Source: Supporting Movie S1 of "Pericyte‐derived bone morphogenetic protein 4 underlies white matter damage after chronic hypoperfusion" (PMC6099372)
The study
The authors examine BMP signalling in post-mortem human brains, in cultured vascular and glial cells, and in mice with chronically reduced cerebral blood flow, and test the effects of BMP4 and its antagonist noggin.

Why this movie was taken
It belongs to the proliferation assay on primary oligodendrocyte precursor cells (OPCs), isolated from cerebral cortices of 1- to 2-day-old Sprague Dawley rats. They are kept in proliferation medium (PDGF-AA, basic FGF, B27), with or without recombinant human BMP4; the assay used 1 or 10 ng/ml, but the dose filmed is not stated. Unstained cells in greyscale transmitted light (looks like phase contrast), Keyence BZ-X700; no fluorescent marker. Two side-by-side panels, each with its own clock. They are not labelled by treatment; left is probably without BMP4 and right with it, but this is unconfirmed. Clock 00:00 to 40:00, most likely hours:minutes, so about 10 min per frame over 241 frames. No scale bar.

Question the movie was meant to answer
Does adding BMP4 affect the shape and behaviour of OPCs in proliferation medium, and if so, how and when?

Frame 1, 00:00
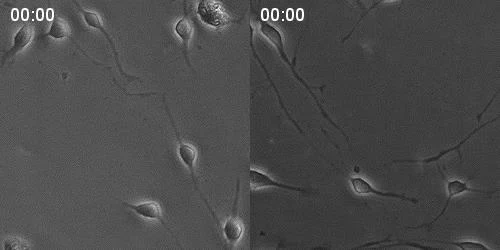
These are oligodendrocyte precursor cells (OPCs), the dividing, migratory progenitors that mature into myelin-forming oligodendrocytes. PDGF-AA and basic FGF act through receptor tyrosine kinases to keep them proliferating and immature, typically as bipolar cells whose processes explore the substrate while the soma follows. BMP4 feeds in a competing signal: its receptors phosphorylate SMAD1/5/8, which induces Id proteins that restrain the oligodendrocyte factors Olig1/2. In other OPC cultures this blocks maturation and pushes cells toward a flat, astrocyte-like form. The movie asks whether that shift in shape and behaviour appears here even with mitogens present, and when.

At the start both populations still look like precursors. Most cells have a small, compact soma, thick enough to give a bright phase halo, and one or two long, slender processes; no cell is broadly spread. In the left panel, one process reaches close to a neighbour's, though contact cannot be confirmed. A rough, granular rounded body there is probably a dying cell. In the right panel, probably the BMP4 culture, some processes look thicker, with short side branches, and one cell has at least three. That may be chance variation or an early response, since the interval since BMP4 addition is unknown.

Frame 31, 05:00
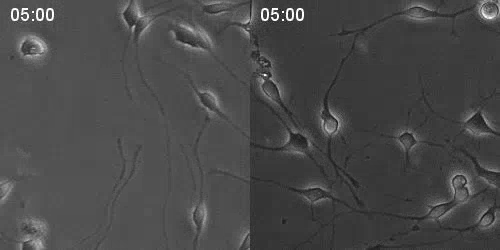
Both populations divide while they migrate, as expected with PDGF-AA and basic FGF present. In the left panel, a cell near the lower edge rounds at 00:30, is two spheres at 00:40 and two process-bearing cells by about 01:00; another cleaves at the upper edge at 01:40. In the right panel, a sphere cleaves at 00:40 and its daughters are spread apart by 01:10, and a second sphere pinches in two at 05:00. Loss of adhesion and cortical tension probably round each cell, and adhesions and processes are rebuilt within about half an hour. Another left-panel cell rounds at 04:40 and shows two bright bodies at 04:50, probably also dividing.

Near the upper edge of the left panel, one OPC sends a process ahead and within 50 minutes its soma has moved along that track, so the cytoskeleton pulls the nucleus after the leading process. The cell later slows, then reverses, its long process now trailing.

In the right panel, more cells have several processes. One that appears bipolar at about 03:20 has at least four thin processes by 05:00, around a kite-shaped soma. OPCs often become multipolar when pausing or turning, so this need not mean a BMP4 fate change. Somata remain compact, without astrocyte-like spreading. The right panel is more crowded, and a bright sphere at its edge could be mitotic or detaching.

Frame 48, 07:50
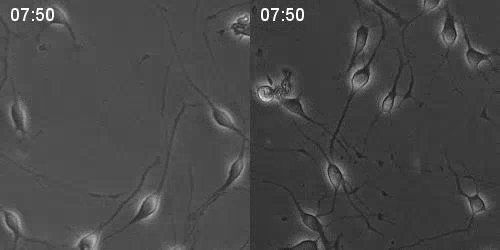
OPCs in both panels are steering: they grow a new process, then commit the soma to it. In the right panel, a cell that paused with one long process on each side sprouts a side branch by 06:00. By 06:20 the branch has lengthened, and by 07:20 the soma has moved along it. Probably Rac-driven actin builds the branch, microtubules stabilise it, and actomyosin pulls the nucleus in. Multipolarity can therefore be a turning step rather than a BMP4 fate change. A neighbour instead glides along one track, trailing a long process.

OPCs also finish dividing. The left-panel cell that rounded earlier elongates with a waist at 05:10 and is two cells end to end by 05:20. One of them then runs into a neighbour at 06:00 and they have parted by 06:20, which could be contact repulsion. In the right panel, the pinched cell becomes two dark, spreading cells at 05:10 that are apart by 05:40.

The bright sphere at the right panel's edge gives way to granular debris beside a dark, angular cell by 05:40, so whether it died or respread is unresolved. Processes there remain more branched than in the left panel, but somata stay compact and mobile, so any BMP4 effect has not stopped migration or caused astrocyte-like spreading.

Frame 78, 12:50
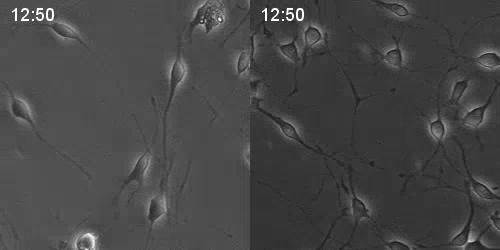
OPCs in both panels keep migrating and dividing. In the right panel, one sphere is two-lobed at 08:20 and two separate cells by 08:40. Another, smooth and process-free at 10:20, pinches at 10:30, and by 10:50 its daughters are drawing apart with new processes. A third rounds at 11:50 beside a neighbour, becomes two dark bodies by 12:10, and one of them moves off by 12:30. A left-panel cell rounds at 09:40 and probably yields two spreading cells by 10:10. Cortical actomyosin rounding, then an actomyosin ring, probably drive this; if the right panel is the BMP4 culture, the cell cycle is running freely there.

OPCs also engage dead cells. In the right panel, two cells contact the same debris at 11:10. In the left, debris travels with a soma between about 09:00 and 12:30, so adhesion and traction probably tow it; engulfment cannot be seen. That debris-bearing cell then rounds into a sphere at 12:40 to 12:50.

Right-panel cells still include more polygonal somata with several fine processes, but one crossing near the debris is strongly bipolar at 12:50. If this is the BMP4 culture, the shape bias remains mixed, without broad astrocyte-like spreading or migration arrest.

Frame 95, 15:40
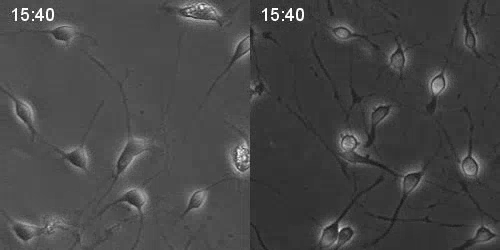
OPCs in the right panel gather, touch and disperse again, so contact seems to redirect migration rather than stop it. Somata cluster by 13:20 to 13:50. One cell then pulls away behind a thick, club-tipped leading process, and by 15:10 it is clear of its neighbour. Its process points away at 15:10 but has swung round by 15:40, so the cell is still steering. OPCs space themselves by self-repulsion in the brain (PMC8128074); local loss of protrusion and a new Rac-driven front probably explain the parting here, though chance crossing is possible.

In the left panel, a bipolar cell glides steadily along its leading process, drawing out a long tail. A second soma reaches it at 15:20, and the two lie over one another as one broad body by 15:40, so the width is overlap, not spreading.

The debris-bearing cell there, rounded at 12:50, flattens again by 13:20 beside the debris. Two somata leave the site by 13:50, but a migrating neighbour had arrived by 13:20, so division is possible and unproven. The debris came with the cell before it rounded and does not mean the cell died.

Several right-panel cells are now simple and club-tipped, which weakens the case for a sustained multipolar BMP4 response.

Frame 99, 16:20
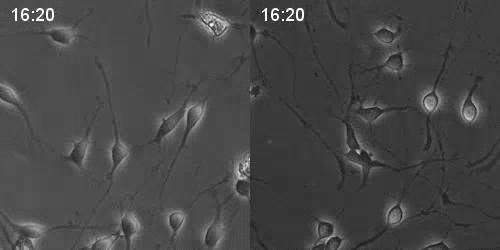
OPCs are dividing in the right panel, which suggests PDGF-AA and basic FGF still drive the cell cycle there. One cell, rounded at 15:40 against a process-bearing neighbour, becomes two lobes by 15:50 to 16:00, and by 16:20 two flattening bodies extend short processes. An actomyosin ring probably splits the rounded cell, then the daughters re-adhere. Near the lower edge, another cell loses its long process and rounds within 10 minutes, then two small bodies appear by 16:00, although an adjacent cell obscures the count. If this is the BMP4 culture, proliferation has not stopped.

The cell touching the first pair withdraws its process and repolarises sideways, consistent with contact repulsion.

In the left panel, the two overlapping cells uncouple: only a thin neck joins them at 16:00 and they are apart by 16:10, one gliding off. They had arrived separately, so this is a crossing of migrating cells rather than cytokinesis.

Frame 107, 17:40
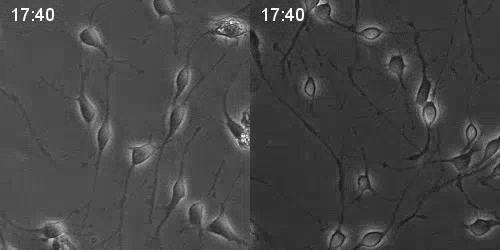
An OPC in the right panel completes another clear division, so proliferation there continues. The cell was bipolar at 16:20. By 16:30 it has drawn in its long process and rounded, and by 16:50 it is two smooth, touching spheres. By 17:10 two flattened bodies with new processes lie there, and one is slender and bipolar by 17:30. CDK1-driven loss of adhesion and cortical actomyosin tension probably round the cell; adhesions and processes are then rebuilt within about 20 minutes. If this is the BMP4 culture, dividing OPCs can still regain a precursor shape.

Nearby, a migrating OPC reaches a stationary neighbour by 16:50, stays against it, then extends away alongside it by 17:40. Contact therefore need not cause immediate repulsion.

Left-panel OPCs mostly glide as bipolar cells, and several line up nearly parallel by 17:30, perhaps following shared tracks. Neither panel shows astrocyte-like spreading.

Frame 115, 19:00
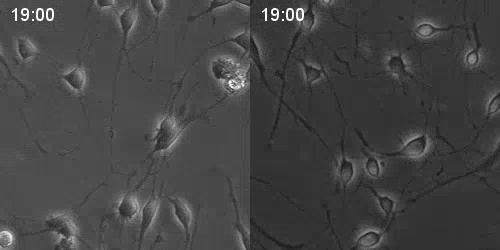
OPCs keep colliding and then sorting themselves out. In the left panel, one bipolar cell slides onto a polygonal neighbour by 18:10, and the pair forms one broad arch at 18:30 before distinct somata reappear by 18:50. A third cell follows the same track into that area, so the dense body at 19:00 is overlapping cells, not astrocyte-like spreading or division. Aligned processes probably guide them. Nearby, a cell with attached debris does seem to divide: it is a sphere at 18:10, bright and two-lobed at 18:30, and two dark, spreading bodies by 18:50, so carrying debris does not stop the cell cycle.

In the right panel, the touching pair separates: one cell leaves upward while the other halts, rounds somewhat and swings its club-tipped process sideways, so repulsion may simply have been delayed. Two cells side by side below at 18:50 came from separate positions and are apart again by 19:00, so they are not daughters.

Two other right-panel cells barely move. One has stayed polygonal throughout; the other changes from compact and bipolar to several-processed after 18:20. Pausing explains this, though an early BMP4 effect would fit. Fast bipolar neighbours show the response, if any, is not uniform.

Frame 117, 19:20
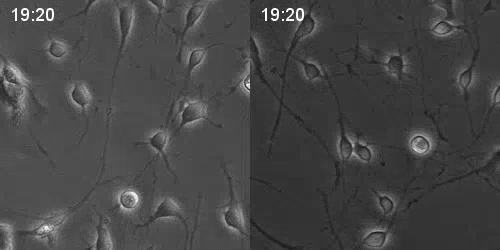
OPCs in both panels now round up as if entering mitosis, so the probable control and the probable BMP4 culture both seem to keep cycling under PDGF-AA and basic FGF. In the right panel, a teardrop-shaped cell with a long process becomes a smooth, bright sphere by 19:10 and stays one at 19:20. In the left panel, a compact cell still sits among its neighbours' processes at 19:10 but is a sphere by 19:20. Loss of adhesion and rising cortical tension probably round both. Neither has yet split, so detachment or early death remains possible.

The dense left-panel body separates into two cells, each with its own processes, by 19:20, which confirms overlap rather than spreading.

In the right panel, one of the two cells that had just parted moves on and settles against a different neighbour by 19:10, so leaving one contact does not prevent a new one. Its former partner stays below and becomes more bipolar, while the polygonal cell barely moves. The mixed shapes there persist, without astrocyte-like flattening.

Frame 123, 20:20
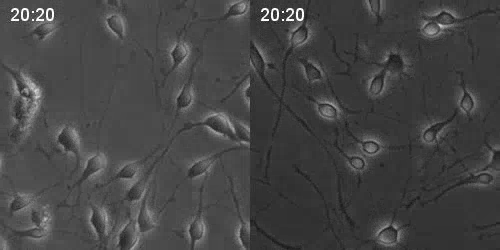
OPCs complete division in both panels, so neither condition has stopped the cell cycle. Both rounded cells noted at 19:20 were mitotic. In the right panel, the sphere is two-lobed by 19:30 and becomes two process-bearing cells by 19:50. One daughter is elongated and the other has several short processes, becoming more bipolar by 20:20. The left-panel sphere still looks undivided at 19:30 but is two flattening cells by 19:40. An actomyosin ring probably splits each, then renewed adhesion and actin growth rebuild the processes. If the right panel is the BMP4 culture, its daughters regain precursor shapes as readily as the control's.

A left-panel OPC pulls its soma along a very long leading process, which shortens ahead of it, as in nucleokinesis.

In the right panel, the side-by-side pair separates, and one member migrates to the nearly stationary polygonal cell. That host now looks darker, with many short processes, so it may be flattening. It remains an exception among compact, motile neighbours.

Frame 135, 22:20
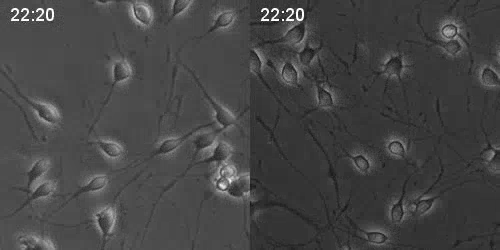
OPCs in both panels complete division, so the probable BMP4 culture is still cycling at 22 h. In the right panel, the cell near the lower edge is a bright, process-free sphere by 21:30, two touching bodies by 21:50, and two elongated cells apart by 22:20. Adhesion and protrusion are therefore rebuilt quickly into a precursor shape. A second sphere, high in that panel, has stayed round from about 21:00 without splitting, far longer than the 10 to 20 minutes the dividing cell spent as a sphere; delayed mitosis or weak attachment could explain it. In the left panel, a smooth sphere at 22:10 beside a dense, dark cell becomes two equal spheres by 22:20, which fits daughters better than apoptotic blebs.

The polygonal right-panel cell lets its visitor leave and stays put, now extending longer, thin processes below. Its soma remains compact and a halo is visible, which weakens my suggestion that it was flattening. Stable multipolar arborisation fits better, with or without BMP4.

Left-panel OPCs glide past one another along shared tracks; two overlap end to end at 21:40 to 22:00, then separate in opposite directions, probably by contact repulsion.

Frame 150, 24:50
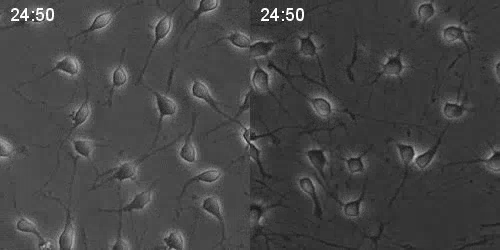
OPCs in the right panel, if that is the BMP4 culture, now split more clearly into sedentary and motile cells, and its somata typically move only about half as far per 10 minutes as those in the left panel. The long-stationary polygonal cell stays put with short, radiating processes. An angular cell above and to its left also barely moves, and a small, square-bodied one below advances little, so my calling the first an exception no longer holds. BMP-SMAD signalling could favour stable, multipolar adhesion, but pausing or crowding could too; somata remain compact.

The long-rounded cell there shows no clear division. A neighbour overlaps it at 23:40 and moves off by 24:00, leaving it round until 24:40; a process-bearing cell occupies its place by 24:50, so it probably respread after more than three hours, too long for the mitoses seen here.

Left-panel OPCs keep gliding and dividing. A cell near the upper edge is a sphere at 22:30 and two bright bodies at 22:40, then two end-to-end cells by 23:10. Another is a sphere at 23:10, two bodies at 23:20 and an aligned, elongated pair by 23:40. More cells fill that panel by 24:50, though immigration may contribute.

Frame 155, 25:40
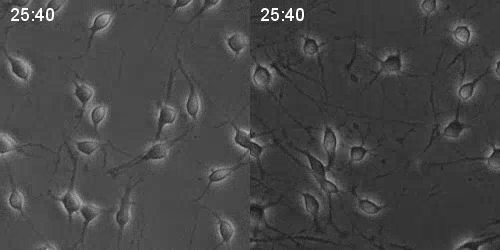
OPCs in both panels switch between pausing and bursts of migration, so many processes on a cell can mark a reversible state. In the left panel, a dark, branched cell advances slowly until about 25:20, then pulls its soma along its long process and is compact and nearly bipolar by 25:40. Probably adhesions at the rear loosen while actomyosin pulls the nucleus forward. This is the probable control, so multipolar shape alone cannot indicate BMP4.

In the right panel, the touching pair separates in opposite directions. One member glides down its long process and reaches a small cell by 25:30; within 10 minutes that cell shifts away, onto a neighbour's track. Contact repulsion fits both partings, though chance crossing is possible. Above them, an oval cell grows a downward process by 25:20 and then moves along it.

The polygonal, angular and square-bodied right-panel cells barely move, so their sedentary state outlasts their neighbours' pauses. I see no completed division or astrocyte-like spreading.

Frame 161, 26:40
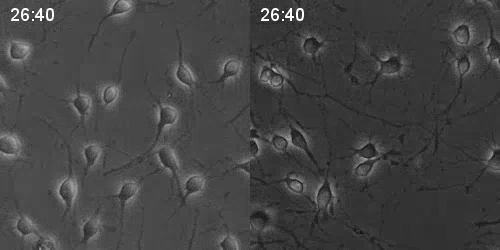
OPCs in the right panel, if that is the BMP4 culture, are still dividing after 26 h. A cell near the panel's inner edge is teardrop-shaped at 26:10, a smooth sphere at 26:20 and two touching spheres at 26:40. Mitotic rounding and cleavage therefore take about half an hour, as in earlier divisions; the daughters have not yet respread.

Below it, three OPCs crowd together by 26:00 to 26:10, then disperse. One glides down along its process while the other two back away on the opposite side. Contact repulsion fits, with Rac-driven protrusion probably restarting away from the contact.

A dark, several-processed cell on the far side becomes bipolar by 26:00 and migrates upward, so multipolarity is reversible in this panel too. The polygonal and angular cells stay put. A visitor reaches the square-bodied cell, which lengthens its processes but barely shifts.

Left-panel OPCs keep gliding; one swings its main process onto a new axis toward an arriving neighbour. I see no division there and no astrocyte-like spreading in either panel.

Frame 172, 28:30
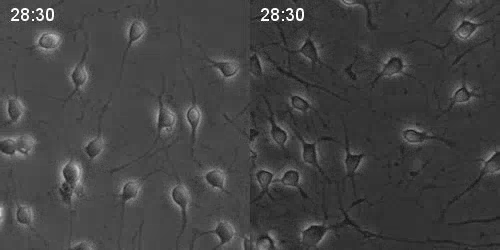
OPCs in both panels complete or near cleavage and rebuild precursor shapes, so mitogens still drive cycling past 28 h. In the right panel, the two spheres seen at 26:40 are flattened, side-by-side daughters with long, nearly parallel processes by 27:00, and they separate by 27:40. If this is the BMP4 culture, respreading remains quick. In the left panel, an edge cell rounds by 28:10 and is two bodies by 28:30.

In the left panel, one OPC pulls its soma along its thick process until about 27:50, when a neighbour's process reaches toward it. It then reverses, raising new processes behind while the old one thins. Contact repulsion probably moves the actin front to its rear.

Nearby, a granular corpse is drawn to an OPC soma by about 27:40 and stays attached. Process traction fits; engulfment is possible but unproven.

In the right panel, two touching cells separate in opposite directions. The polygonal and angular cells remain nearly stationary, the angular one with a more tapered soma, but neither spreads like an astrocyte.

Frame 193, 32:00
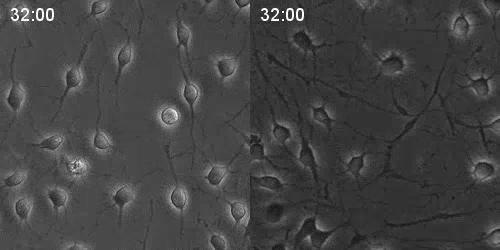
OPCs in the right panel, if that is the BMP4 culture, now more often stay put and extend several or long, branched processes. The polygonal soma looks broader and darker, ringed by short spikes, and a cell along the outer side becomes star-shaped by 32:00. Thin branches lengthen across the open space, apparently from a barely moving cell above. BMP-SMAD signalling could favour this adhesive, process-rich state, but crowding could too. Division continues: two bright spheres appear together in the lower inner corner at 30:10 and flatten by 30:20, and a cell near the lower edge is a sphere at 31:10, two-lobed at 31:20 and two dark, angular, touching somata by 32:00. Dark, low-halo cells lie where both pairs respread, so these daughters may be flatter, an early hint of spreading.

Left-panel OPCs keep compact precursor shapes and divide. The oval upper cell is two-lobed at 29:40 and a pair by 30:20. The debris-bearing cell rounds at 29:20, is two bodies at 29:40, and by 30:20 one daughter moves away while the other keeps the debris; that soma is still visible at 31:50 and only briefly masked at 32:00. The OPC that reversed earlier loses its long process and is a smooth sphere by 32:00, probably entering mitosis.

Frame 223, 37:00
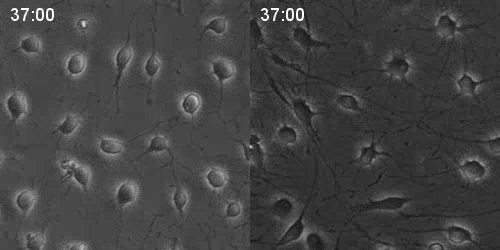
OPCs in the left panel, the probable control, keep dividing although many now barely move, so slowing alone marks neither BMP4 nor cell-cycle exit. The sphere seen at 32:00 is two-lobed by 32:10 and two spindle cells end to end by 32:40, apart by 32:50. A second is a sphere at 33:00, two bodies at 33:10 and two separate cells by 34:00. An edge cell is a sphere at 35:10 and two bright bodies at 35:20, then two darker cells by 36:10. Their somata stay smooth and compact, and the debris-bearing soma holds its attached debris, so adhesion without visible uptake persists.

Right-panel OPCs, if that is the BMP4 culture, settle further into a star-shaped, process-rich state, and I see no division there. The polygonal cell stays put in its fringe of short spikes, while a rounded cell above it and another below become clearly star-shaped by 37:00. BMP-SMAD signalling could favour such radial adhesion. The state is not fixed, since the long branches across the open space are largely withdrawn by 35:20. The two dark daughters near the lower edge part, and one migrates inward as a low-halo spindle by 35:20, so a flatter cell can still be motile.

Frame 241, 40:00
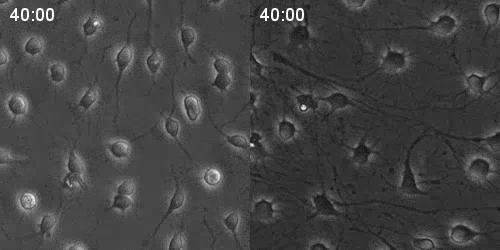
OPCs in the left panel, the probable control, divide in a burst, so their slowing is not cell-cycle exit. An upper cell rounds by 38:00, is two touching bodies at 38:30 and two separated cells by 39:00. Two more cleave after obvious rounding: one is a sphere at 39:20 to 39:30 and a pair at 39:40, the other a sphere at 39:40 to 39:50 and a pair at 40:00. Another, rounded since before 38:00, elongates at 40:00, perhaps in anaphase, and two are bright spheres, probably in mitosis. PDGF-AA and basic FGF probably still drive this.

In the right panel, probably the BMP4 culture, I see no division here, and most cells hold dark, spiky or star-shaped forms. A spindle cell near the lower edge becomes star-shaped by 39:30; the other dark spindle becomes flask-shaped with a thick, curved process. One process-bearing cell collapses into an irregular body at 38:20 that keeps a bright granule to the end, probably dying.

By the end, the panels differ more in shape than in speed. BMP-SMAD signalling could cause this late, process-rich, perhaps astrocyte-directed state, but without markers or confirmed panel labels, fate remains unproven.

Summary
OPCs move by extending a leading process and pulling the soma along it; actin growth and actomyosin traction probably drive this. They pause, branch and turn, and many part after contact. To divide, they withdraw their processes, round up, cleave and respread, often within about an hour. Both populations start as compact, mostly bipolar precursors (00:00). I count about a dozen clear or probable divisions in each panel before 32:00, from 00:40 onward, consistent with PDGF-AA and basic FGF driving the cycle. In the right panel, probably the BMP4 culture, early multipolar shapes come and go. Its cells slow gradually: at 20:00 to 24:00 a typical soma moves about half as far per 10 minutes as in the left panel. By 32:00 to 40:00 many are darker, broader and spiky or star-shaped. Left-panel cells, probably the control, slow mainly between 24:00 and 32:00 and end equally slow, but keep smooth, compact somata. After 32:00, the left panel shows six divisions (32:10, 33:10, 35:20 and three from 38:20 to 40:00); I saw none in the right panel.

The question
The movie answers partly. If the right panel is the BMP4 culture, BMP4 is associated with a shift from bipolar, motile precursors to stationary, process-rich cells. The shapes are mixed at 15:40, stationary multipolar cells appear by 20:20 to 26:40, and the panels differ clearly at 40:00. The right panel slows several hours earlier than the left, but it also starts more crowded, so density could contribute. Division continues to about 31:20 there, so any effect is gradual; late division may fall, though one small field per condition cannot establish that. Shape is the better discriminator at the end, because both panels are then slow. Right-panel cells in the paper's companion movie also become ringed with short processes, but its conditions are not stated here. In other work BMPs push progenitors toward astroglia (PMC6337410). Panel identity, dose and time since BMP4 addition are unconfirmed, and astrocyte fate cannot be judged without markers.

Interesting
1. Right-panel multipolarity is reversible in some cells at about 26 h but widespread by 40:00. Cells may pass a commitment point after sustained SMAD signalling, though crowding could contribute. Confidence is moderate for the shape change, low for commitment. Test: add noggin at successive times, then track shape and stain for phospho-SMAD1/5/8, OLIG2 and GFAP.

2. After 32:00 both panels are nearly static, yet only the left visibly divides, so slowing and cell-cycle exit may be separate. Density may limit movement in both, while BMP4 may also restrain the cycle. Confidence is moderate for the pattern, low for the cause. Test: match plating density, vary BMP4 and track a FUCCI cell-cycle reporter over many fields.

3. OPCs carry dead-cell debris, and carriers still divide: one clearly at 29:20 to 30:20 and one probably at 18:10 to 18:50. This could be sticking and towing, or early engulfment. Confidence is high for attachment and fairly high for division, low for uptake. Test: add pH-sensitive-labelled apoptotic bodies, stain LAMP1, and block phagocytic receptors.

